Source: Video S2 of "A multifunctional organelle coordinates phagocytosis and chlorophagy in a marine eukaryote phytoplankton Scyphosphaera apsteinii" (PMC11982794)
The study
The authors ask whether this non-motile, calcified, photosynthetic alga can also take up particles as food, and how material is processed inside the cell. They use cultured diploid cells (strain RCC1456), offered beads or bacteria in the feeding tests, with light, confocal and electron microscopy.

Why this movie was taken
It belongs to the first, descriptive part on how cells behave at their surface. It shows a normally calcified cell, whereas a companion movie shows a decalcified one. The coccosphere is made of two kinds of non-interlocking calcite coccoliths: flat plate-like muroliths and large barrel- or urn-shaped lopadoliths. Single panel, colour differential interference contrast (DIC), transmitted light; no fluorescent marker or added prey is mentioned for this movie. 70 frames cover about 30 min (roughly 26 s apart if evenly spaced; the interval is not stated). No clock or scale bar is visible in the first and last frames, and no scale is given.

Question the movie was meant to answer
What, if anything, happens at the surface of a cell that still has its coccosphere, and where around the cell?

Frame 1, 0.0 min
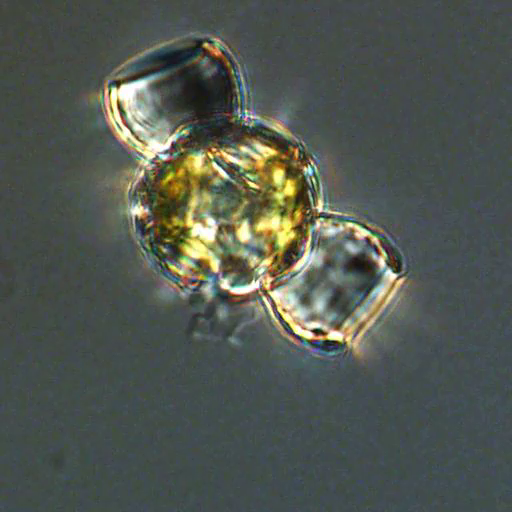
This is a single diploid *Scyphosphaera* cell living inside a shell it made itself. In coccolithophores, each calcite coccolith forms in an intracellular vesicle and is then exocytosed onto the surface, so the membrane already handles large cargo going out. The authors ask whether material can also come in. Two barrel-shaped lopadoliths stand out on roughly opposite sides of the cell, and flat muroliths, seen edge-on, make up the tight rim around the protoplast. Pigmented plastids fill much of the cell periphery around a paler centre that probably holds the nucleus and vacuoles. Because the coccoliths do not interlock, the cell could in principle push membrane out between them.

The cell looks intact, and its surface may already be active at one place. Beside the base of one lopadolith, where the murolith rim is indented, thin, irregular, branching material extends into the medium. It has the low contrast of soft, uncalcified matter and seems to start at a gap in the coccosphere. It could be cytoplasmic extensions resembling pseudopodia, but secreted mucilage or stuck debris would look similar in one frame. Extension, retraction or remodelling would favour living cytoplasm. The blurred fringes elsewhere around the shell are probably out-of-focus optics and cannot be counted as extensions.

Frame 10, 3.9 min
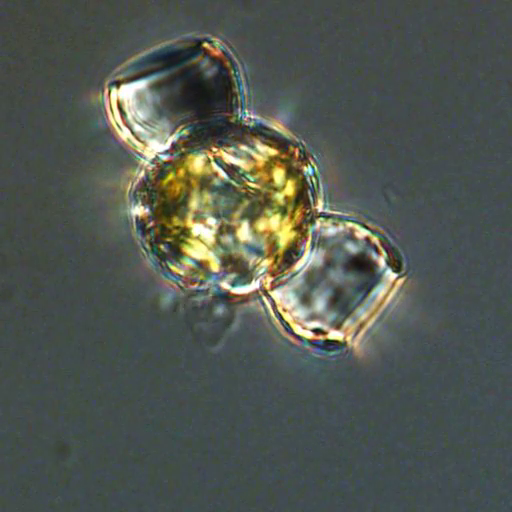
The cell is reshaping the soft material at the gap in its coccosphere, which supports the reading of living cytoplasmic extensions. By 0.4 min one thin branch has become a sharp spike reaching well beyond its neighbours, and less than half a minute later the spike is gone and its place is taken by a loop. The branches then merge into a broader lobe by about 2 min, whose free edge runs from the gap toward the foot of the nearby lopadolith, so the active zone is wider than a point. The lobe sends a fine tail outward at 2.6 min and by 3.9 min is a veil-like pouch with a tapered tip. The coccoliths hold still meanwhile, so drifting debris is unlikely; a mucilage strand flexing in the water is harder to exclude.

Remodelling this quick, with no steady net growth, would fit membrane pushed out and pulled back by a cytoskeleton, probably actin, as in the pseudopodia of other protists. The activity remains local: I see no comparable extension elsewhere around the shell. The plastids keep their arrangement. A small rod-like body, possibly a bacterium, appears near the cell on another side in the 3.9 min frame, untouched by the extension.

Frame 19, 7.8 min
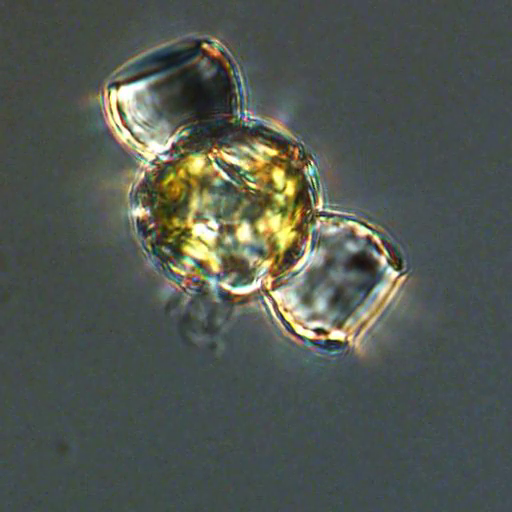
The cell keeps rebuilding the extension at the same gap, switching between rounded and finger-like forms, and begins a second, smaller process along the shell. The tapered pouch rounds into a broad lobe by about 5 min. By 6.1 min a thin process projects beside it, and the lobe appears as a ring with a short arm. The arm is shorter by 7.0 min, and by 7.8 min the ring has given way to a crumpled, looping tangle with a small knob at its tip. From about 5 min a faint side process lies against the shell away from the lopadolith, and by 7.4 min it is a distinct stub, so the membrane is also spreading a little sideways.

A mucilage strand could flex, but it would not easily round up, put out an arm and refold while the coccoliths stay still, so active membrane is now the better reading. Actin assembly and contraction probably drive it, although nothing here labels actin. The ring could be a curled sheet, a looped process or a swollen bleb; it is not evidence of a feeding cup, since I see no particle enclosed or drawn inward. Another rod-like body shows out in the medium at 5.7 min, in one frame only and untouched. The plastids and the rest of the shell show no matching change.

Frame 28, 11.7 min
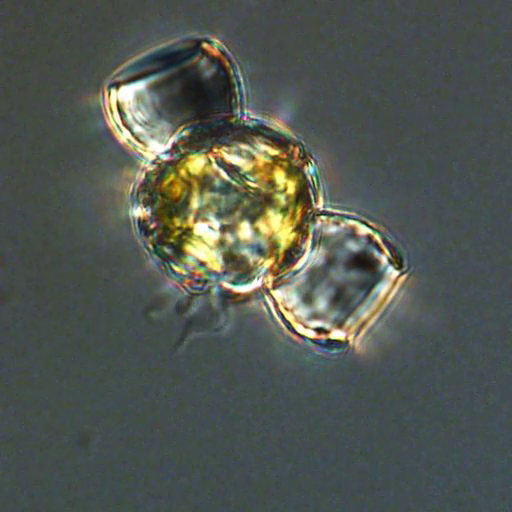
The cell now splits its membrane extension into several processes instead of holding one lobe, still from the same gap in the coccosphere. The tangle rounds into a compact, ring-like lobe by 8.7 min, then loosens and crumples. By 10.4 min it has opened into a branched form with a pointed tip, among the farthest reaches of the extension so far. That tip is drawn in within the next half minute, leaving a blunt crossbar, and by 11.7 min a long tapered process points outward again. Meanwhile the side stub along the shell, away from the lopadolith, has grown gradually: it is a curled, knob-ended arm by 10.4 min and longer by 11.7 min.

The cell thus runs two tempos at once, with a tip that extends or withdraws in under half a minute and a side arm that lengthens over a few minutes. The quick changes suggest that membrane is redeployed from a reserve at the base, not newly made. Passive bending may still contribute: a small particle out in the medium shifts after 10.4 min, showing some movement there. But the long process does not trail the way that particle moved, which favours active extension. Nothing is seen being caught; probing the surroundings fits, but its function is unproven. The coccoliths and plastids stay in place.

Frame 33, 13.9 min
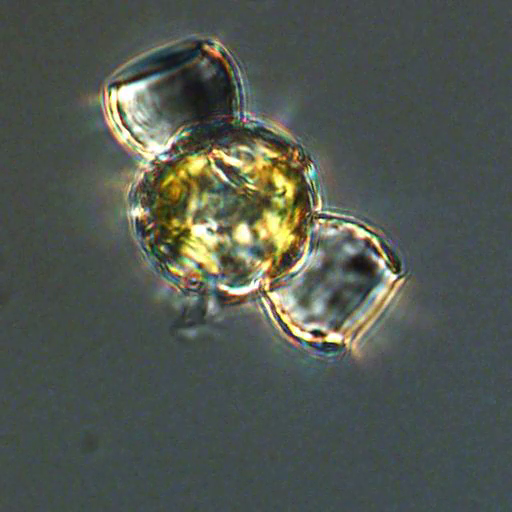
The cell pulls its long processes back and gathers the membrane into a shorter cluster at the same gap, so extension is again followed by withdrawal. The sideways, knob-ended process turns into a large blur at 12.2 min, draws in to a small blob beside the gap by 12.6 min, and is barely discernible after 13.0 min, while the long tapered one shortens into a folded, lobed mass. By 13.0 min the cluster has become a few short, roughly parallel stalks with blunt tips. These draw together, and by 13.9 min they look like a stout stalk with a broadened end spread roughly parallel to the shell.

Contraction or disassembly of an internal skeleton, probably actin, would explain shortening followed by spreading at the tip. The side arm loses sharpness before it shortens, so it probably also tilted out of the focal plane. The broadened end could be a small sheet or several overlapping tips. A rod-like body, possibly a bacterium, shows far from the cell at 12.6 min and is not contacted. I see no particle carried inward, so this withdrawal is not evidence of uptake. The coccoliths and plastids keep their arrangement, and activity stays confined to this one site.

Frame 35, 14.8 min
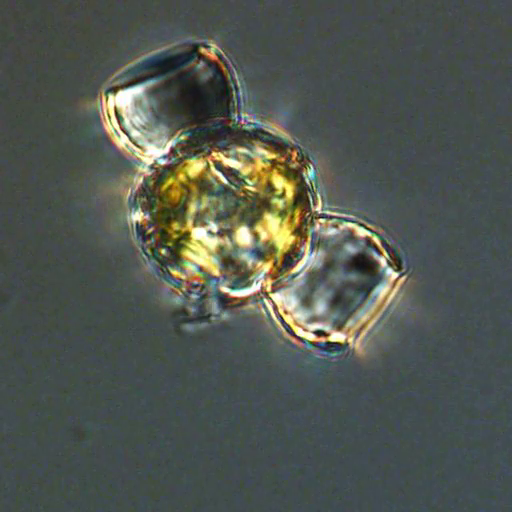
The cell shortens its extension by about a fifth and reshapes the outer end, with the membrane still gathered at the same gap. The broad end narrows by 14.3 min into a slanted, foot-like lobe, then by 14.8 min flattens into a sharper crossbar on short stalks, held close to the shell, with a faint arm to one side. This suggests that the base stays anchored while the tip is drawn in and reorganised locally, probably by actin turnover or pulling at the membrane edge. A thin sheet turning edge-on could look similar, so the sharper bar need not be a new structure.

The small particle in the medium continues to drift, but the extension does not stream with it, again favouring active control over passive trailing. Nothing is seen attached or drawn in. The plastids keep their arrangement. The two lopadoliths shift in opposite directions, as parts of one turning body would, so the whole cell rocks by about 1.5 degrees; that is too little to account for the shortening or the new shape.

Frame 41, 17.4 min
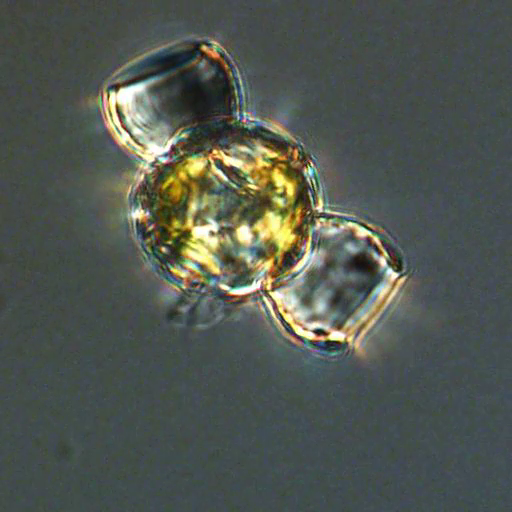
The cell draws its extension closer to the coccosphere and spreads it sideways, replacing the stalked crossbar with low, looping folds. The bar tilts by 15.2 min and opens into a rounded, foot-like loop by 15.7 min. From 16.1 min the lobe widens along the shell, and by 17.4 min it is a shallow row of loops with a darker knob at one end, all still next to the same gap. The bar opening into a loop fits the earlier suspicion that it was a thin sheet or fold seen edge-on.

Shortening while widening suggests that membrane is being redistributed as well as withdrawn, probably by actin-based pulling at the base with continued protrusion at the margins. The outline fades at 17.0 min, so part of it may have left the focal plane rather than retracted. The drifting particle moves farther away without being contacted, and I see nothing captured. The coccoliths and plastids keep their arrangement, and no second active site appears.

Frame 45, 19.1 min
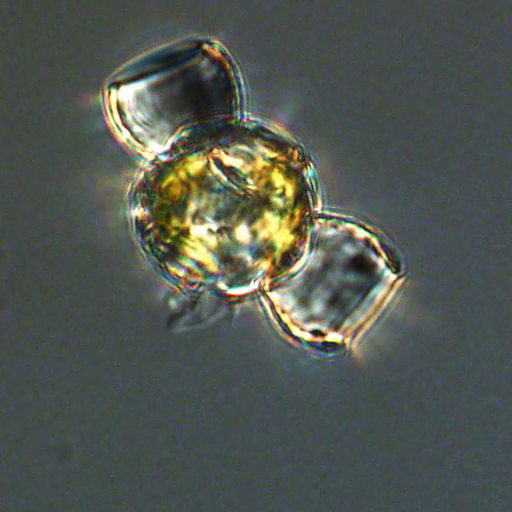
The cell merges its row of low loops into one tapered, sheet-like lobe, then swings it slightly outward, so the sideways spreading seen last time gives way to renewed pointing. The loops smooth out by 17.8 min and flatten into a long lobe lying along the shell by 18.3 min. By 19.1 min the lobe has a pointed, darker-edged tip angled away from the coccosphere. Neighbouring folds probably opened into a continuous sheet that actin then drew to a point, though a folded sheet turning in the focal plane could look alike.

The cell also shows a fine process between this lobe and the nearby lopadolith. It is a faint strand along the shell at 18.3 min and a short spike by 18.7 and 19.1 min. The active zone may therefore be slightly wider than a single point, or the spike may branch from the same base out of focus. I see no particle captured, and the coccoliths and plastids keep their arrangement.

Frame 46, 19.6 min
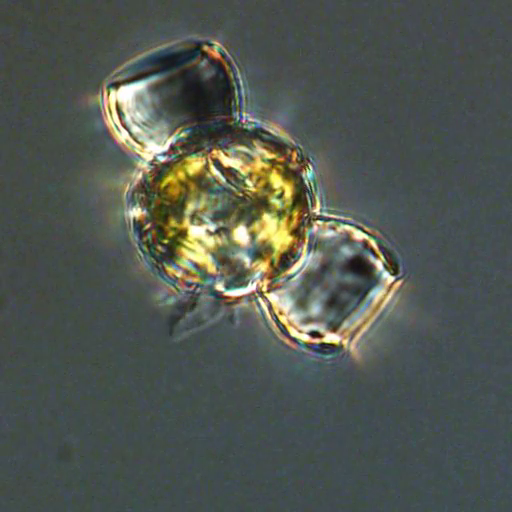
The cell keeps swinging its tapered lobe away from the coccosphere and opens it wider, continuing the outward turn of the last note. By 19.6 min the lobe is a broader, leaf-like sheet: its tip points more steeply into the medium, and a pale interior lies between defined edges. The tip now stands about a fifth farther from the shell, yet the long outer edge is about as long as before, so this looks more like unfolding and pivoting about an anchored base than growth. Actin pushing or stiffening the margins could hold such a sheet open, though a tilt toward the focal plane would also make it look wider.

The fine spike nearer the lopadolith has become a short, two-edged flap or pair of points. Its persistence and change of shape support a real second process, although I still cannot tell whether it shares the main lobe's base. A faint short arm also shows on the lobe's other side. The cell captures nothing visible, and its coccoliths and plastids stay in place.

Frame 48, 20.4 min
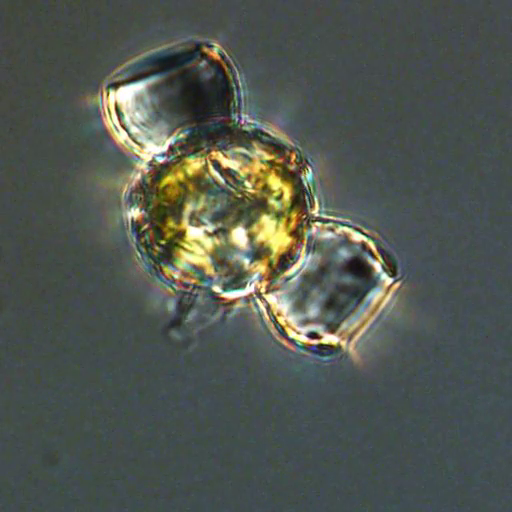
The cell gathers the sheet's margins into thicker strands and rounds off its tip, so the smooth leaf becomes an irregular, web-like extension. By 20.0 min the edge farther from the lopadolith has darkened into a stalk, and the opposite edge has become ragged. By 20.4 min the stalk ends in a small looped knob with a short hook beside it. The extension still reaches about as far into the medium, so membrane is probably being redistributed toward the edges and tip, perhaps by actin bundling. A sheet crumpling or turning in the focal plane could look similar.

The separate flap near the lopadolith is no longer distinct; a thin, uneven strand now runs from that area to the tip. The two processes may therefore be parts of one sheet with a broad base, although overlap could also make them seem joined.

The looped tip encloses no recognisable particle, and the one in the medium drifts farther off. The plastids and coccoliths keep their arrangement.

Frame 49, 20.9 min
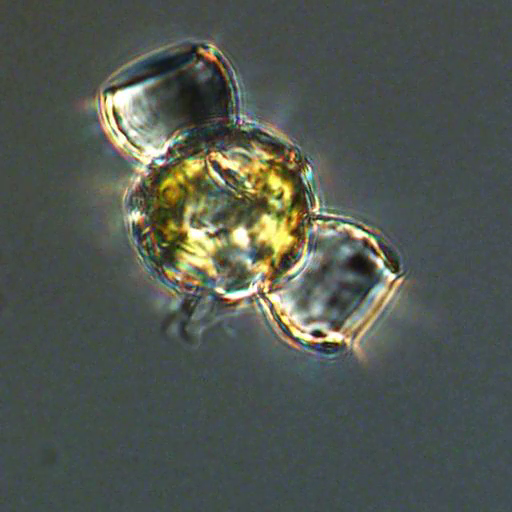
The cell breaks its web-like extension into rounder, more separate processes without withdrawing it. The stalk's small knob is replaced by a thicker central process with a blunt, looped end, and the hook beside it becomes a curled arm on the side away from the lopadolith. The extension reaches about as far into the medium as before, so membrane is probably being rearranged within it, perhaps as actin bundles bend or loosen. Folds turning through the focal plane could contribute.

The thin strand from the lopadolith side still meets this cluster, with a short spike near it. The link is therefore more than a momentary overlap, which modestly supports a shared, broad-based extension. The curled ends enclose no recognisable particle, and the plastids keep their arrangement.

Both lopadoliths shift slightly in the same rotational sense, favouring slight rocking of the whole cell over a loose coccolith. Such a small tilt cannot explain the refolding.

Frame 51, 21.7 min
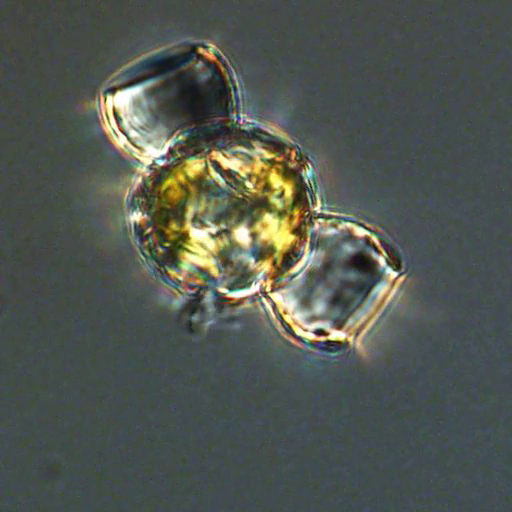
The cell gathers its separate processes into a shorter, denser cluster at the same gap, turning from rearrangement in place to partial withdrawal. The curled arm on the side away from the lopadolith is fainter by 21.3 min and no longer separate by 21.7 min, while the central process darkens near its base. By 21.7 min a compact, knobbed lobe sits closer to the shell. The tip retreats only a little, so most of the change is sideways gathering. Membrane is probably being pulled together at the anchored base, perhaps by actin contraction or disassembly of the arm's support.

The strand toward the lopadolith no longer forms a clear bridge; a short, blurred arm now points that way, low along the shell. It may have detached or partly retracted, but the blur means it could also have left the focal plane, so the shared broad base remains unsettled.

The cell draws in no recognisable particle, and the one in the medium drifts on, far from the extension. The plastids and coccoliths keep their arrangement.

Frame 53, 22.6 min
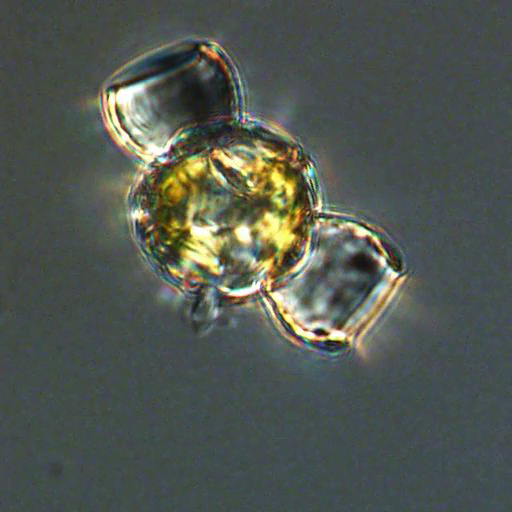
The cell draws the dense cluster into a narrower, smoother lobe on a short stalk, continuing the sideways gathering at the same gap without full withdrawal. By 22.2 min the knobbed mass has lengthened into two roughly parallel edges, and by 22.6 min it is a slim, spindle-like lobe with a paler interior and a blunt tip. The tip retreats very little, so membrane is probably being pulled in from the sides and aligned along the stalk, perhaps by actin bundling. A sheet turning edge-on would also narrow the outline.

The low arm toward the lopadolith shortens to a small knob or two beside the lobe. This fits retraction better than defocus alone, because the remnant is fairly distinct, but it does not settle whether the two share a base.

The shell and upper lopadolith shift slightly, consistent with the earlier rocking and too little to explain the reshaping. The cell encloses no recognisable particle, and its plastids keep their arrangement.

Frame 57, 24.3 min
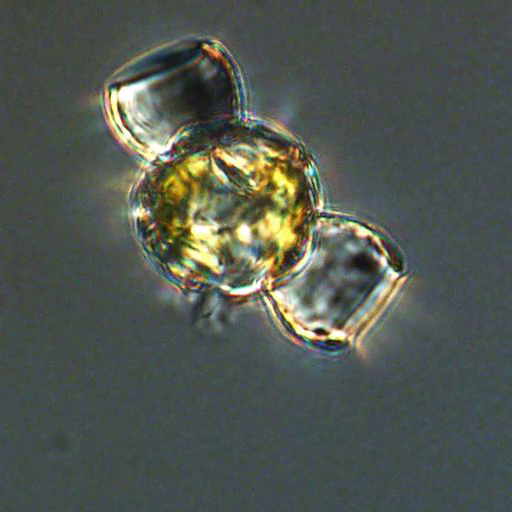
The cell rounds its slim lobe into a sac, sends a thin tail from it, then breaks the whole extension into short fingers, all within two minutes at the same gap. By 23.0 min the spindle is a blunt, ring-like lobe, and at 23.5 min a fine tail leaves its tip. The tail has shortened to a forked or knobbed end by 23.9 min, and by 24.3 min a few blunt, diverging processes lean slightly toward the nearby lopadolith.

This repeats the earlier lobe-and-tail sequence, which suggests that the anchored base recycles one pool of membrane, probably through bursts of actin assembly and disassembly. The tail pointed outward while the distant particle drifted roughly the opposite way, so local flow is unlikely to have drawn it out. Part of the tail's loss could still be defocus.

The particle is now slightly nearer but remains far out of reach. Nothing is seen captured, and the plastids keep their arrangement.

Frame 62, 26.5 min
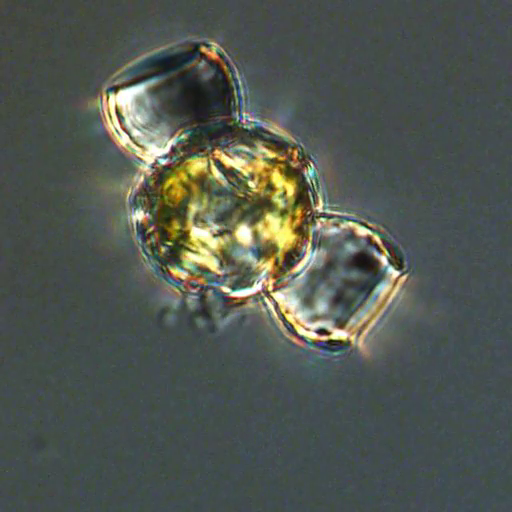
The cell spreads its short fingers into a low, wide row of loops along the coccosphere, returning to the sideways layout seen around 17 min. The fingers first bunch into a looped stalk by 24.8 min, and at 25.2 min a knob-ended process leans toward the nearby lopadolith. The cluster then shortens and widens. By 26.5 min a curled, ring-like arm lies on the side away from the lopadolith, with a knobbed centre and a faint arm on the other side. Spreading both ways from one gap suggests that membrane drawn back from the tip is fed into side processes, probably by local actin turnover; flow in one direction would not push arms apart like this.

Inside the cell, a brown body just beneath the murolith beside the gap, plain in the first ten minutes, has faded to about a third of its earlier dark area, while the plastids keep their arrangement. It may be a pigmented inclusion breaking down or moving out of the focal plane; I see nothing pass from the extension into it. The curled arm encloses no recognisable particle, and the drifting one moves farther away.

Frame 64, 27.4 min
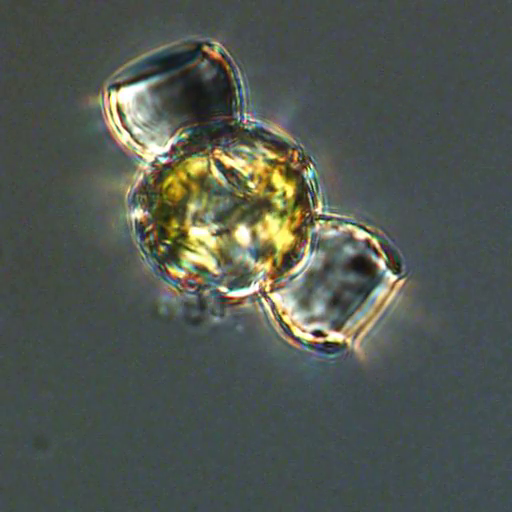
The cell keeps its membrane low along the coccosphere but sorts the row of loops into separate rounded lobes. The knobbed centre loosens by 27.0 min, and by 27.4 min it is a smooth, U-shaped lobe with a paler interior, beside a shorter, narrower one toward the lopadolith. The curled arm on the other side loses its open ring and becomes a blurred patch, by folding up or by leaving focus. With little change in reach, membrane is probably being rounded up locally as actin support relaxes and pressure or membrane tension smooths the outline.

The faint arm toward the lopadolith is replaced by one or two tiny specks just beyond the shorter lobe. They could be out-of-focus tips, shed fragments or small particles; I see no contact or inward movement.

The lopadoliths shift slightly in the same rotational sense, again fitting whole-cell rocking, and the plastids keep their arrangement.

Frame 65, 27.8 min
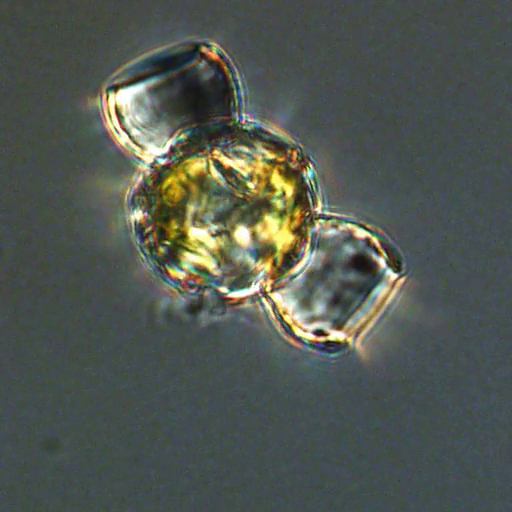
The cell pulls its rounded lobes closer to the coccosphere and compacts them, so the brief smooth, separate form gives way to partial withdrawal at the same gap. In under half a minute the U-shaped lobe shortens into a dense, dark knob close to the rim, and the narrower lobe toward the lopadolith becomes a small closed loop. Membrane is probably being drawn back and folded at the anchored base, perhaps by actin contraction, although a lobe tilting along the viewing axis would also look shorter and darker.

On the side away from the lopadolith, the blurred patch now shows faint, finger-like streaks along the shell. The arm there has therefore probably refolded out of focus rather than been fully withdrawn.

The tiny specks are no longer distinct; I did not see them move inward, so their loss is not evidence of uptake. The plastids keep their arrangement.

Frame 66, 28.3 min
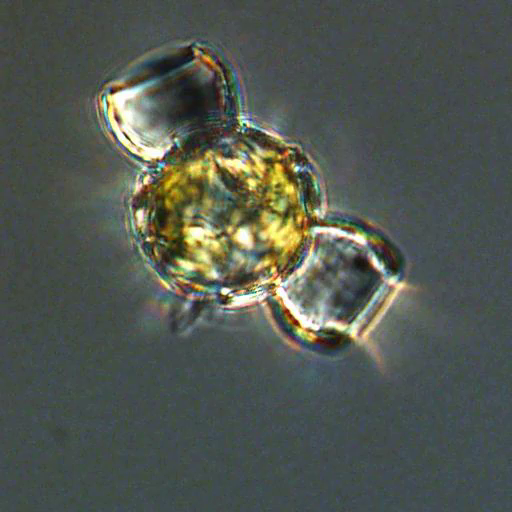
The cell still holds its extension at the same gap, now as a short, elongated loop with two edges, leaning away from the nearby lopadolith. The dense knob and the small closed loop beside it are gone, and only a faint smear remains on the lopadolith side. Membrane may have been unfolded from the knob into this loop, probably by renewed actin-supported protrusion.

This step is less secure than earlier ones, because the plastids, shell rim and both lopadolith walls all change appearance together in one frame. The in-plane turn is well under a degree, so a change of focus, or a tilt toward the viewer, is the likely cause. The loop could therefore be a different level of the same folded sheet, and the missing lobe may be out of focus rather than retracted.

A small ring that had sat at the rim beside the gap disappears in the same step. It depended on focus, so it was probably a diffraction ring around a coccolith edge or granule and not a vesicle taken in. The loop holds no recognisable particle, and I see no clear plastid rearrangement beyond the blur.

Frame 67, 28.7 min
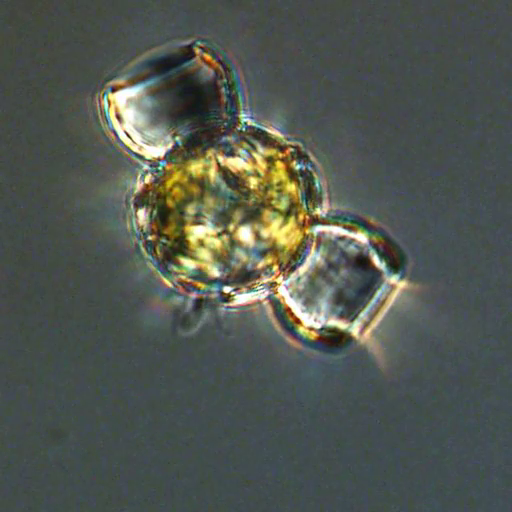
The cell opens its narrow loop into a broader, rounder lobe and shows a second, short process beside it, so its membrane is again split into separate extensions at the same gap. The lobe now hangs more directly outward, with a thin edge around a pale interior, and a faint streak lies along its side away from the nearby lopadolith. Where only a smear was visible on the lopadolith side, there is now a thin stalk with a slightly hooked tip.

The plastids and shell keep nearly the same sharpness as in the last frame, so this change is more securely real reshaping than the previous step. The stalk may have re-extended or tilted into focus from the smear. Reach barely changes, which fits redistribution of existing membrane, probably by local actin turnover, rather than net growth.

The lobe encloses no recognisable particle, and the plastids keep their arrangement.

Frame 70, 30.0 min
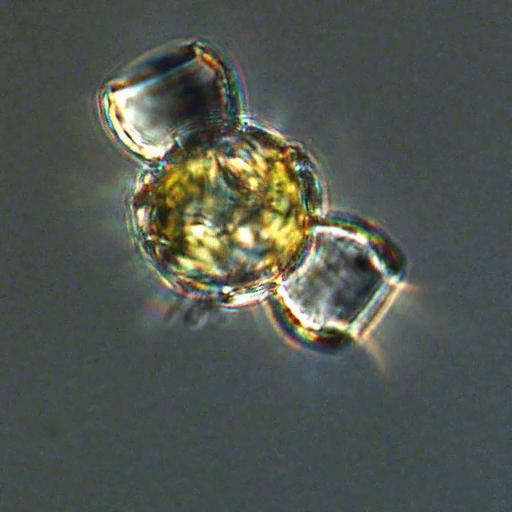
The cell draws its extension back toward the coccosphere and ends the movie with a low row of blunt lobes at the same gap. By 29.1 min the hooked stalk on the lopadolith side has shortened into a small knob, while the streak on the other side has become a distinct curved finger. The knob then fades to a smear. By 30.0 min the finger and the central lobe are both shorter and sit close to the rim. Shell and plastids stay equally sharp, so most of this is probably real withdrawal, perhaps by actin contraction or disassembly, although the faded stalk may have left focus.

Over the half hour, this calcified cell has repeatedly extended, reshaped and partly withdrawn soft processes from one anchored zone, and its typical reach has fallen by about a fifth since the first half. I found no second site around the shell at either focal level. That fits filopodium-like membrane passing between non-interlocking coccoliths. No particle is visibly captured or carried inward, so a feeding role remains possible but unshown here.

